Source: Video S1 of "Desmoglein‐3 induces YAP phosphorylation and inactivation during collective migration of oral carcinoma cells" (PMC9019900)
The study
The authors compare the Hippo-YAP pathway in a panel of human oral keratinocyte lines (normal, dysplastic and carcinoma). They use siRNA knockdown and overexpression to test what YAP and the cell-junction protein desmoglein-3 do in cell migration.

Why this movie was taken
It is the control film for the random migration test. H157 cells, a human oral carcinoma line from the buccal mucosa, were treated with scrambled (non-targeting) siRNA and seeded sparsely. After two days they received mitomycin C (3 µg/ml, 3 h) to block proliferation, then were filmed for 24 h. Single greyscale panel, apparently transmitted light; no fluorescent marker is mentioned. The caption gives 10 min between frames and playback at 10 frames per second; the methods say 20 min, but the 147 frames fit 10 min. The methods give a 10× objective. No scale bar or clock is visible. The identification relies on the supplied caption; the frames carry no label.

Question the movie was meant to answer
How do sparsely seeded control H157 cells behave and move over a day, as a reference for YAP siRNA-treated cells?

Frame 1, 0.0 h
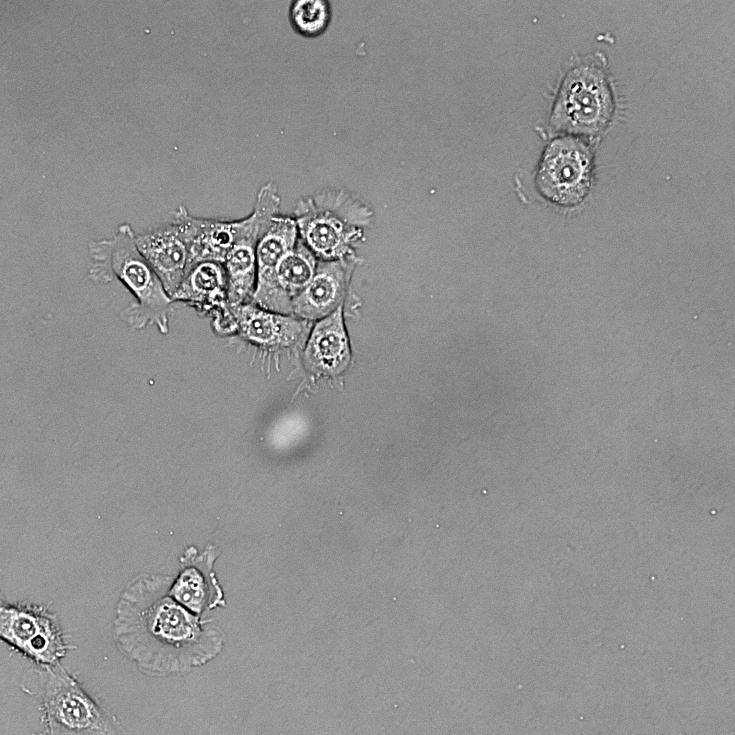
H157 oral carcinoma cells are keratinocytes that still hold on to one another: in such epithelia, cadherin-based adherens junctions and desmosomes (which contain desmoglein-3) tie neighbours together, while actin polymerisation pushes out lamellipodia, integrin adhesions grip the substrate and myosin contraction pulls the rear in. Migration depends on the balance between these. YAP, a transcriptional co-activator restrained by Hippo signalling and cell crowding, can shift that balance through its target genes. These control cells should keep their YAP, and mitomycin C crosslinks their DNA to block division, so spreading or displacement should reflect motility rather than growth.

At the start, the cells are mostly in groups despite sparse seeding: one island of about ten, plus a few pairs. Inside the island, cells abut along tight borders, and their large nuclei carry prominent nucleoli, typical of biosynthetically active carcinoma cells. Protrusion is confined to free edges, where marginal cells spread ruffled lamellipodia or thin spikes, either filopodia or retraction fibres; a still image cannot separate these. In one pair, a cell has a broad fan-shaped lamella facing away from its partner, suggesting that contact suppresses protrusion and polarises the cell outward. One isolated cell is rounded, perhaps poorly attached or dying. Whether any group is travelling is not yet known.

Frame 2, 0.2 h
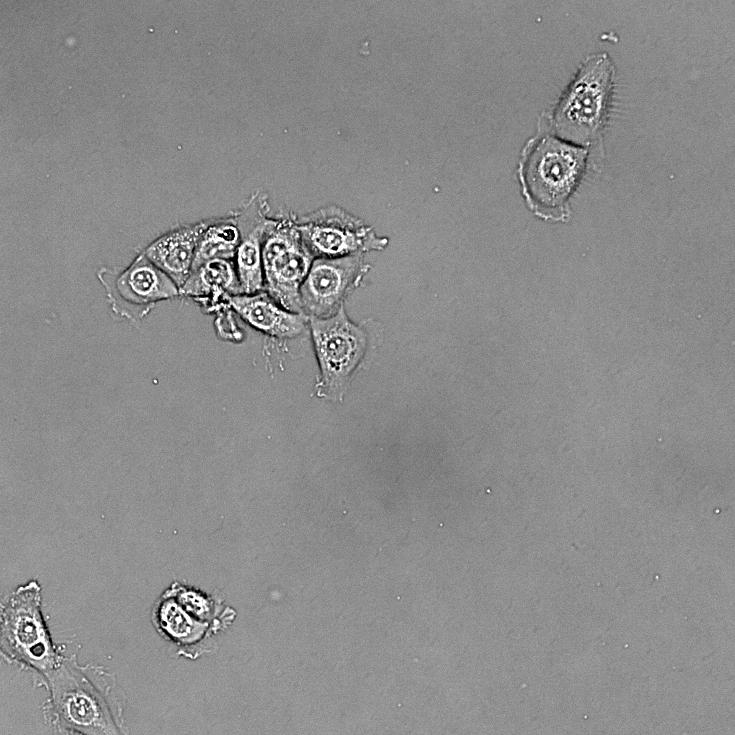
The H157 cells are remodelling quickly while staying attached, with actin-driven protrusion and probably myosin-driven contraction active at once. In the pair that had the broad fan, the lamella has collapsed and both cells have pulled into a compact body, leaving only small ruffles and fibres, so its outward polarity was transient. In the upper pair, by contrast, one cell has extended a ruffled lamella along its outer side while keeping its border with its partner.

Within the island, cells are squeezed and rearranged: one has narrowed with its nucleus now oval, and two central nuclei now overlap, either in a binucleate cell or in cells sliding over each other. Darker borders suggest taller, contracting cells. The lower marginal cell has withdrawn from its spikes, which remain as beaded strands, favouring retraction fibres. The rounded cell is gone, consistent with poor attachment. That a lamella wider than its cell can vanish within ten minutes shows how unstable these protrusions are.

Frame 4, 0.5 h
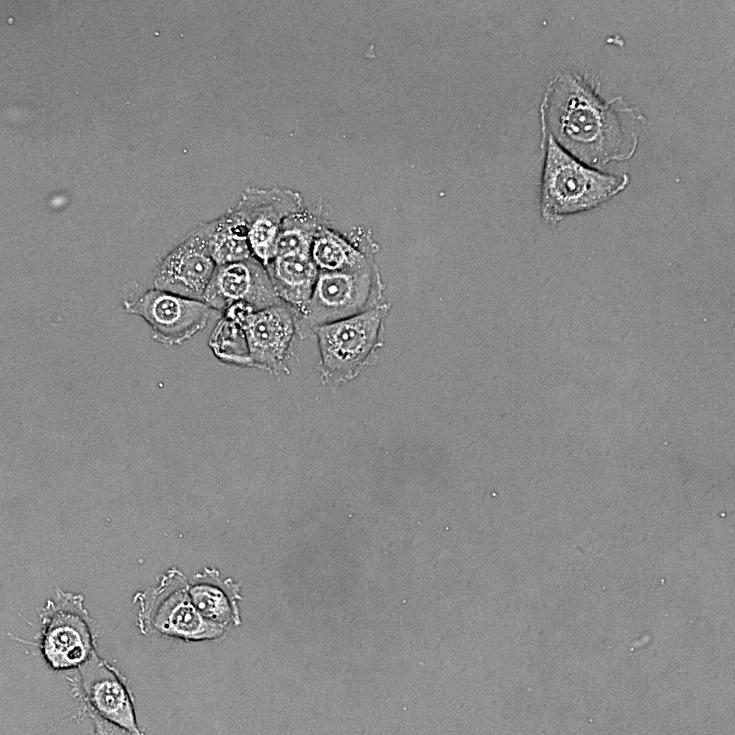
The H157 cells have switched from contraction back to spreading, and protrusions keep changing sides without breaking most junctions. The compacted pair first pushed a lamella out on one side, then withdrew it and ruffled on the opposite side. In the upper pair, the lower cell's broad lamella has collapsed into a triangle while its partner now spreads; their shared border has swung diagonally but held. Such short-lived polarity probably reflects Rac-driven actin assembly repeatedly giving way to Rho-myosin contraction.

In the island, the squeezed cell has shifted outward and become compact beneath a broad new marginal lamella, and the cell with the crescent-marked nucleus has spread into the space it left. The overlapping nuclei are now side by side. No border shows between them, but flat overlapping cells can hide one, so a binucleate cell and two neighbours remain equally possible. Marginal cells have largely re-spread, with little net travel by the island. The lowest pair has moved roughly a nuclear diameter, its rear-facing cell, now rounded, trailing fine fibres but still tethered to its partner.

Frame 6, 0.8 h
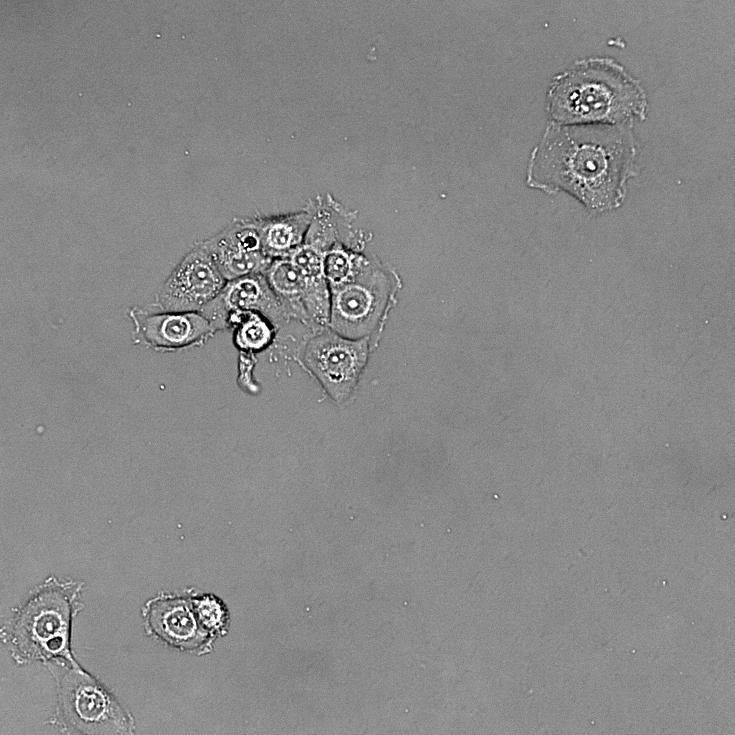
The H157 cells are still cycling between spreading and contraction, and two have now gone as far as rounding up. The island's lower marginal cell first narrowed, leaving retraction fibres, then pulled into a tall ball with a strand trailing outward and beaded remnants on the substrate. This suggests myosin contraction overpowered its integrin adhesions. Its nucleus and nucleoli remain visible, arguing against mitosis; early death is possible, and whether it re-spreads will tell. In the compact pair, one cell has likewise rounded, with a knobbly, perhaps blebbing surface, but stays attached.

Elsewhere spreading wins. The trailing cell of the lowest pair has re-spread, keeping only a narrow tether to its partner. Both upper cells have flattened along a straightened border and shifted together by about half to three-quarters of a nuclear diameter. On the island's upper margin, one lamella has retracted to a taut edge while its neighbour protrudes. The nuclei that overlapped now differ in size and texture, hinting that they belong to different cells.

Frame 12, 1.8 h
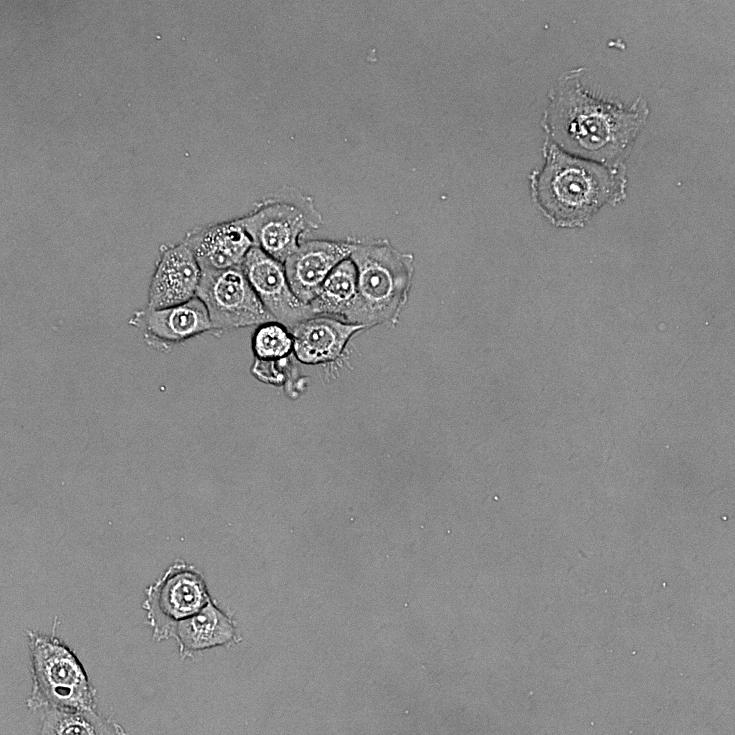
The H157 cells continue to cycle between spreading and contraction, and rounding proves reversible: the rounded cell of the compact pair has re-spread, arguing against death. Its pair has also turned clockwise by somewhat less than a quarter circle without separating, continuing a slow clockwise turn since the start, probably because the two cells' tractions act off-axis across an intact junction. The island's ball-shaped cell flattened only partly before rounding again and still drags its tail, so its fate remains open.

The island's other lower cell shrank to an oval with a visible gap, then re-spread, rejoined and contracted again over retraction fibres. Such contacts can apparently be lost and rebuilt within tens of minutes, although thin tethers could be missed. The island itself reshuffles with little net travel. A sharp border now divides the formerly overlapping nuclei, so they belong to separate cells.

The upper pair has slipped back the way it came by about three-quarters of a nuclear diameter, its rear edge now concave, so its earlier shift was not the start of a journey. The lowest pair has gone farther, partly leaving view, by alternating stretching with rear retraction.

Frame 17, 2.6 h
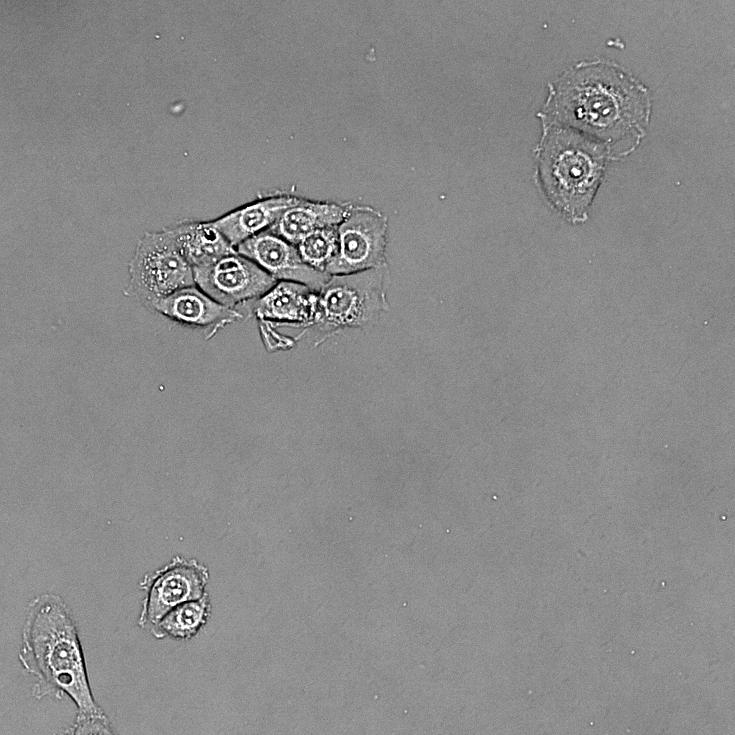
The island's ball-shaped H157 cell has re-spread, which argues against death and suggests that rounding was a reversible loss of adhesion and rise in contraction. It stayed round until about 2.3 h, then flattened into a polygon with a taut free edge, still anchored by its tail. Contact with the rest of the island probably helped hold it in place.

The island is compacting: its lower and right-hand cells have moved inward, some by a nuclear diameter, while the upper margin has barely advanced. The notch there has closed, the central cell has turned sideways and a marginal cell has stretched beneath a dark, taut edge. This fits tension shared through junctions that still let neighbours rearrange. The crescent beside one nucleus is now a sharply bounded lens, probably a vacuole indenting it.

The upper pair has reversed again, moving back by about half a nuclear diameter with one broad and one tapered cell, so it is oscillating about one place rather than migrating behind a leader. In the lowest pair, the visible cell has extended away from its partner, stretching the link between them, while the compact pair still pulses with little travel.

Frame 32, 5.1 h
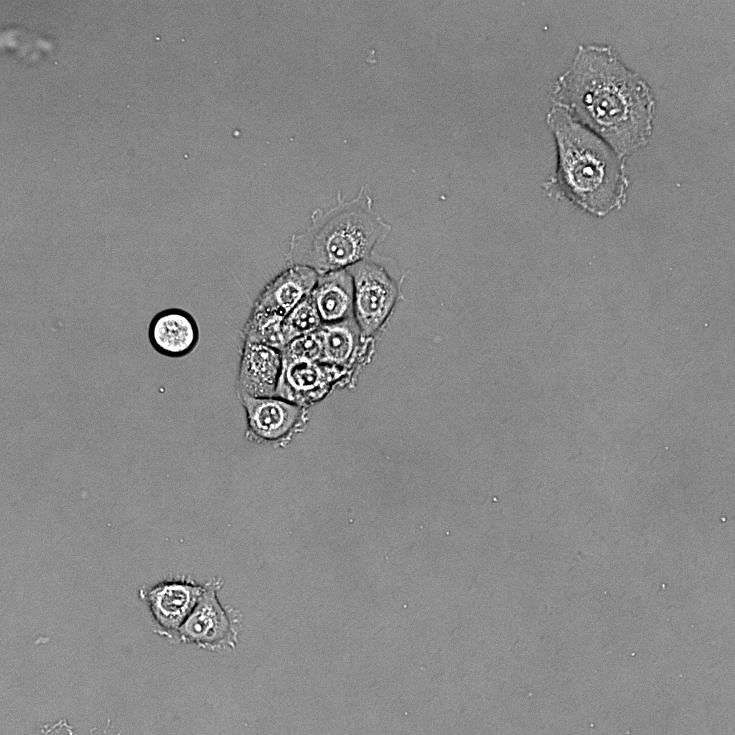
The H157 island has changed from local reshuffling to collective rotation, turning counterclockwise while shifting its centre by two to three nuclear diameters. Its long axis swings through nearly a quarter circle, but the nuclei turn by only about 55 degrees on average and unequally: one marginal cell rides more than 90 degrees around the edge while cells on the far flank turn by about 30. Most neighbours keep their order, so junctions are probably transmitting traction and aligning polarity, as in other rotating epithelial clusters (PMC9943890). The island has also packed tighter. After 4.6 h the riding cell spread a broad lamella outward, remaining attached only at its rear like a leader cell.

The formerly ball-shaped cell rounded again around 3.0 h, then re-spread by 3.9 h while being carried along, strengthening the case for reversible adhesion loss. All eleven island cells remain, so the round cell newly beside the island probably arrived from the medium.

The compact pair reverses: its clockwise turn continues until about 3.3 h, nearly half a circle from the start, and then it swings back counterclockwise by about 70 degrees with its junction intact. Off-axis traction thus has no fixed handedness here. The lowest pair's visible cell rounded against its partner by 3.5 h, then re-spread and moved almost wholly out of view. The upper pair pulsed with little net travel.

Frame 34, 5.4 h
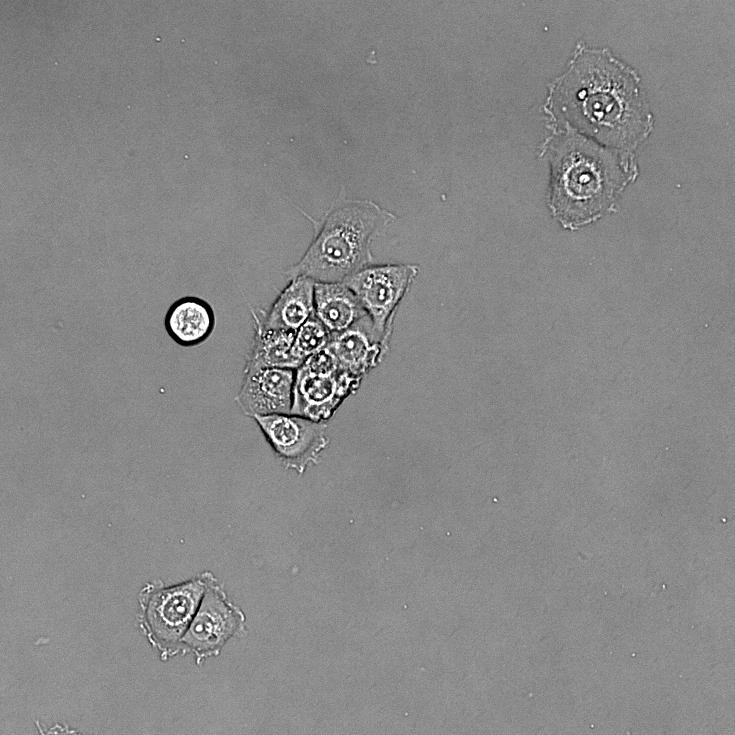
The H157 island is still rotating counterclockwise, now carried by short pulses at its edge. Cells on the flank nearer the round cell have slid down, the lowest cell has moved across, and the opposite marginal cell has moved up and outward, each by about half a nuclear diameter, while the order of neighbours is preserved. That pattern fits traction still shared through intact junctions.

The leader-like cell has not led: its lamella collapsed and it compacted by 5.3 h, then re-spread as a longer cell with a fibre at its side and no nuclear advance, so my leader comparison was premature. The marginal cell below it on the rotating flank spread outward, then withdrew over probable retraction fibres. The lowest cell likewise spread and then narrowed to a wedge with a taut rear edge and ruffles at its outer tip.

Both complete pairs flattened, with little travel. The round cell drifted toward the island without spreading, as expected if it is unattached.

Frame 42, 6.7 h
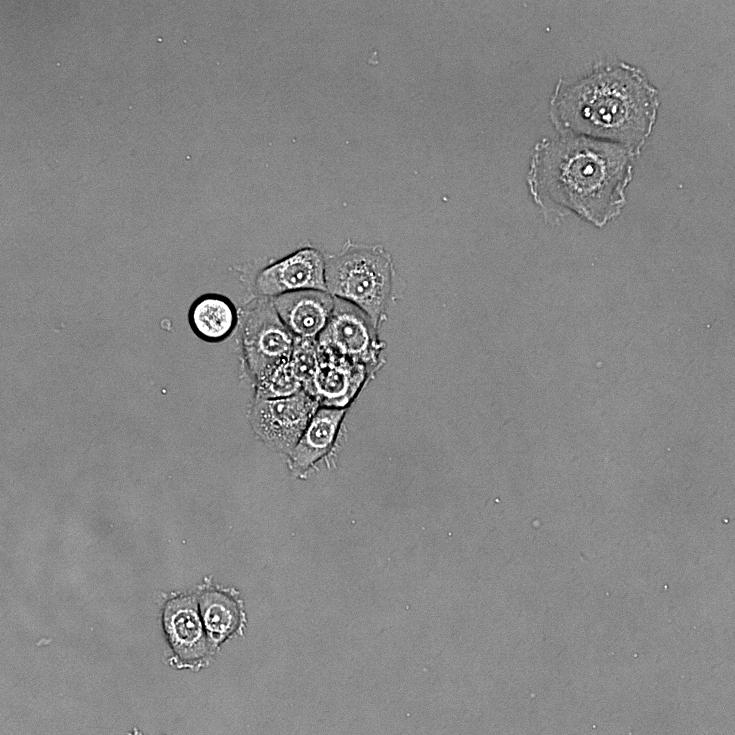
The H157 island is still rotating counterclockwise, by roughly another 25 degrees, and also shortening end to end as it draws its outlying cell back in. That former leader-like cell narrowed to a spindle at about 6.1 h, re-spread alongside its marginal neighbour, then contracted again behind a taut outer edge. Its nucleus moved about one and a half nuclear diameters, mostly sideways with the rotation, but also about half a diameter in toward the group's centre, probably pulled by its own contractility through the retained junction. Beneath both cells the border has become a smooth arc, suggesting tension shared across several junctions.

The lowest cell crossed by about one nuclear diameter and ended narrow, over probable retraction fibres, while the flank cell beside the round cell spread outward until it almost reached it. The round cell stopped drifting after 5.9 h, perhaps through weak attachment, but has not spread.

The compact pair contracted around 6.1 h and turned counterclockwise by about an eighth of a circle with its junction intact. The upper pair kept pulsing lamellae with little travel, so strong protrusion still yields little displacement.

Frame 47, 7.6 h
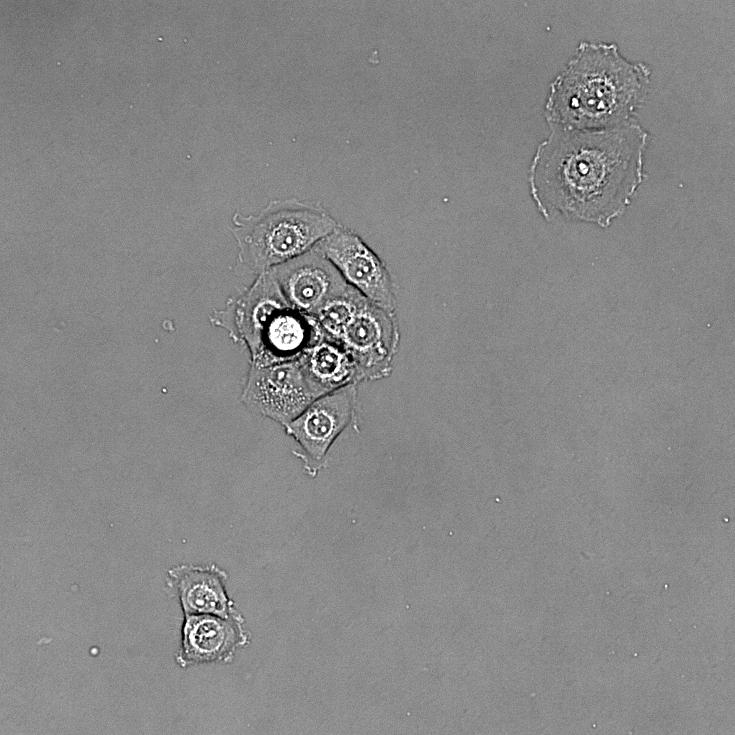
The H157 island has paused its rotation and is extending along its upper side. Cells of the upper half and the flank beside the round cell have moved up together, the nearest by about a nuclear diameter, while the opposite side has barely shifted. The former leader-like cell narrowed to a taut wedge by 7.2 h, then spread a broad outward lamella. Its nucleus advanced this time, and the cell behind kept pace and spread, so it may now be leading, probably by pulling through the retained junction.

The round cell stayed put until flank-cell ruffles reached it at 7.2 h. By 7.4 h it had moved more than its own diameter onto the island, then slowed. Underlying nuclei stay in order, so it lies on top. Retrograde actin flow may have carried it, though rolling is possible.

The compact pair turned nearly another quarter circle counterclockwise, junction intact. In the upper pair, the lower cell collapsed at 7.4 h and re-spread by 7.6 h, with little travel.

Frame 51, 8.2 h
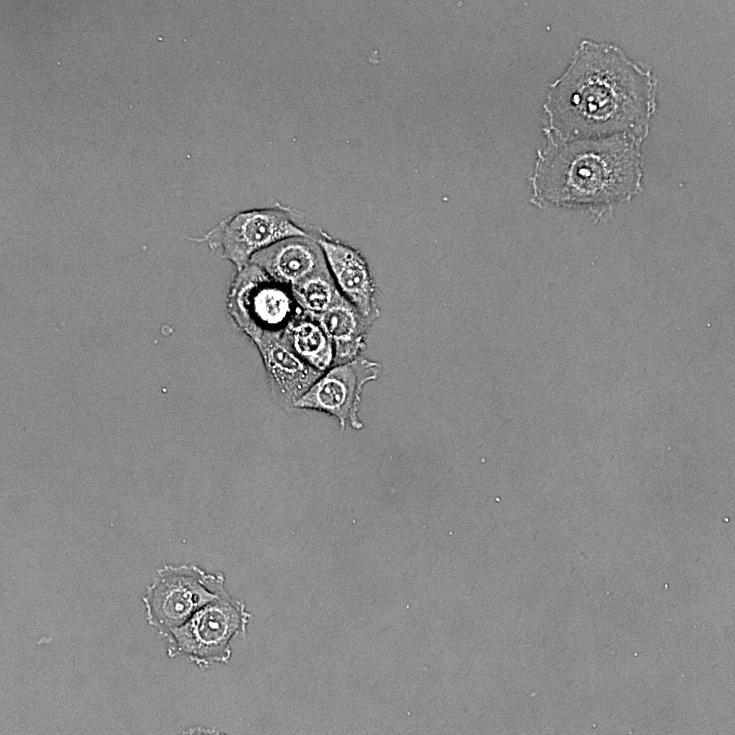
The H157 island has begun to travel as a unit while drawing in its rear. Most of its nuclei have moved about three-quarters to one nuclear diameter toward the leader-like cell's side. That cell's lamella withdrew, fanned out again by 8.1 h and then shrank to a narrow tip with a trailing fibre, yet its nucleus kept advancing. This supports leadership, but contraction behind it probably contributes too. The marginal cell beside it instead slipped backward, so the advance is not uniform.

At the rear, the lowest cell flattened against its neighbour behind a taut edge by 7.9 h, then re-spread and shifted sideways. The island's long axis tilted slightly counterclockwise, a modest return of rotation. Dark borders and one tall, teardrop-shaped inner cell suggest rising tension. The unspread round cell moved with the cells beneath it, favouring attachment over rolling.

The compact pair turned about another eighth of a circle counterclockwise, its junction intact, while the upper pair pulsed almost in place.

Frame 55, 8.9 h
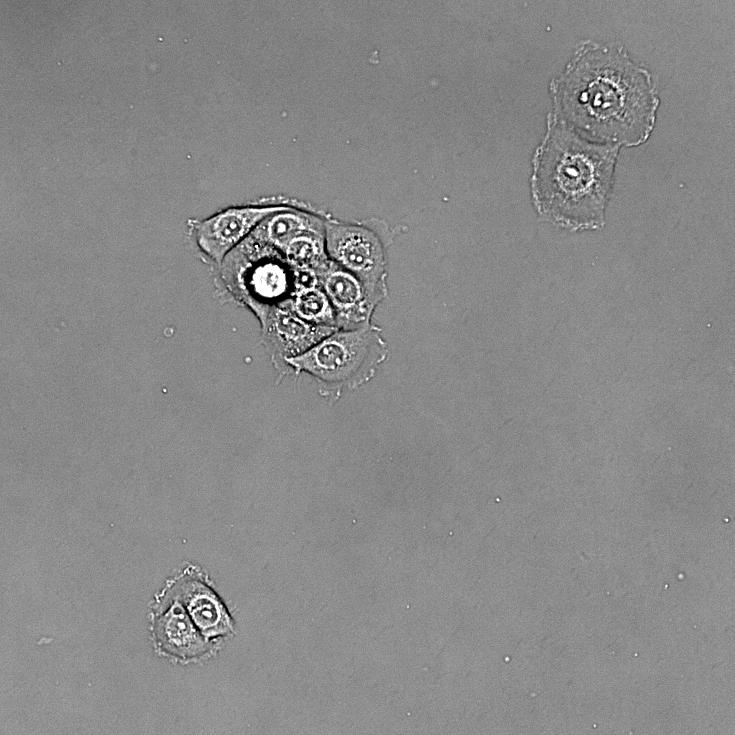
The H157 island is now shortening along its direction of travel because its rear is catching up with a front that has nearly stopped. Most follower nuclei have advanced by about one nuclear diameter or more. The former leader-like cell instead slid sideways along the upper margin, and the cell behind has moved up beside it. Both now lie beneath one smooth, taut arc with ruffles beyond it, suggesting contractile tension shared across their junction. This weakens my view of that cell as a sustained leader; follower traction and contraction probably contribute much of the advance.

The lowest cell narrowed to a spindle with a trailing process by 8.7 h, then re-spread outward while keeping contact. The marginal cell that had slipped backward now advances and spreads. The unspread round cell still travels with the island.

The compact pair contracted and turned nearly a fifth of a circle counterclockwise before partly re-spreading. In the upper pair, the lower cell withdrew one flank, shortening but preserving the shared border.

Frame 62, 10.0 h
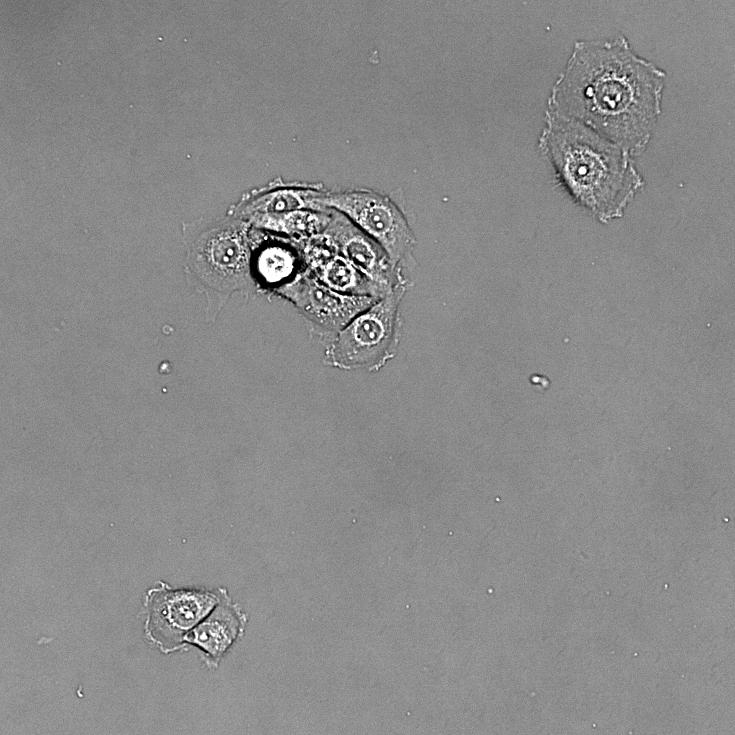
The H157 island has resumed counterclockwise rotation, by roughly 15-20 degrees, while its centre moves most of a nuclear diameter. Neighbours stay in order, so rotation and travel probably share traction transmitted through junctions. The corner cell at the end of the taut arc has left it, swinging down the flank and flattening into a broad, thin lamella opposed to the island's advance. Its retained contact suggests outward polarity without leadership.

The lowest cell spread, contracted to a taut lens by 9.5 h, then repeatedly re-spread as it moved more than a nuclear diameter around the edge. The round cell lagged and shifted against the island, uncovering a nucleus at 9.5-9.7 h before hiding it again. It therefore sits on top and can slip or roll, weakening my view of firm attachment.

The compact pair turned just over a quarter circle counterclockwise, spreading outward while keeping its junction. The upper pair pulsed with little travel.

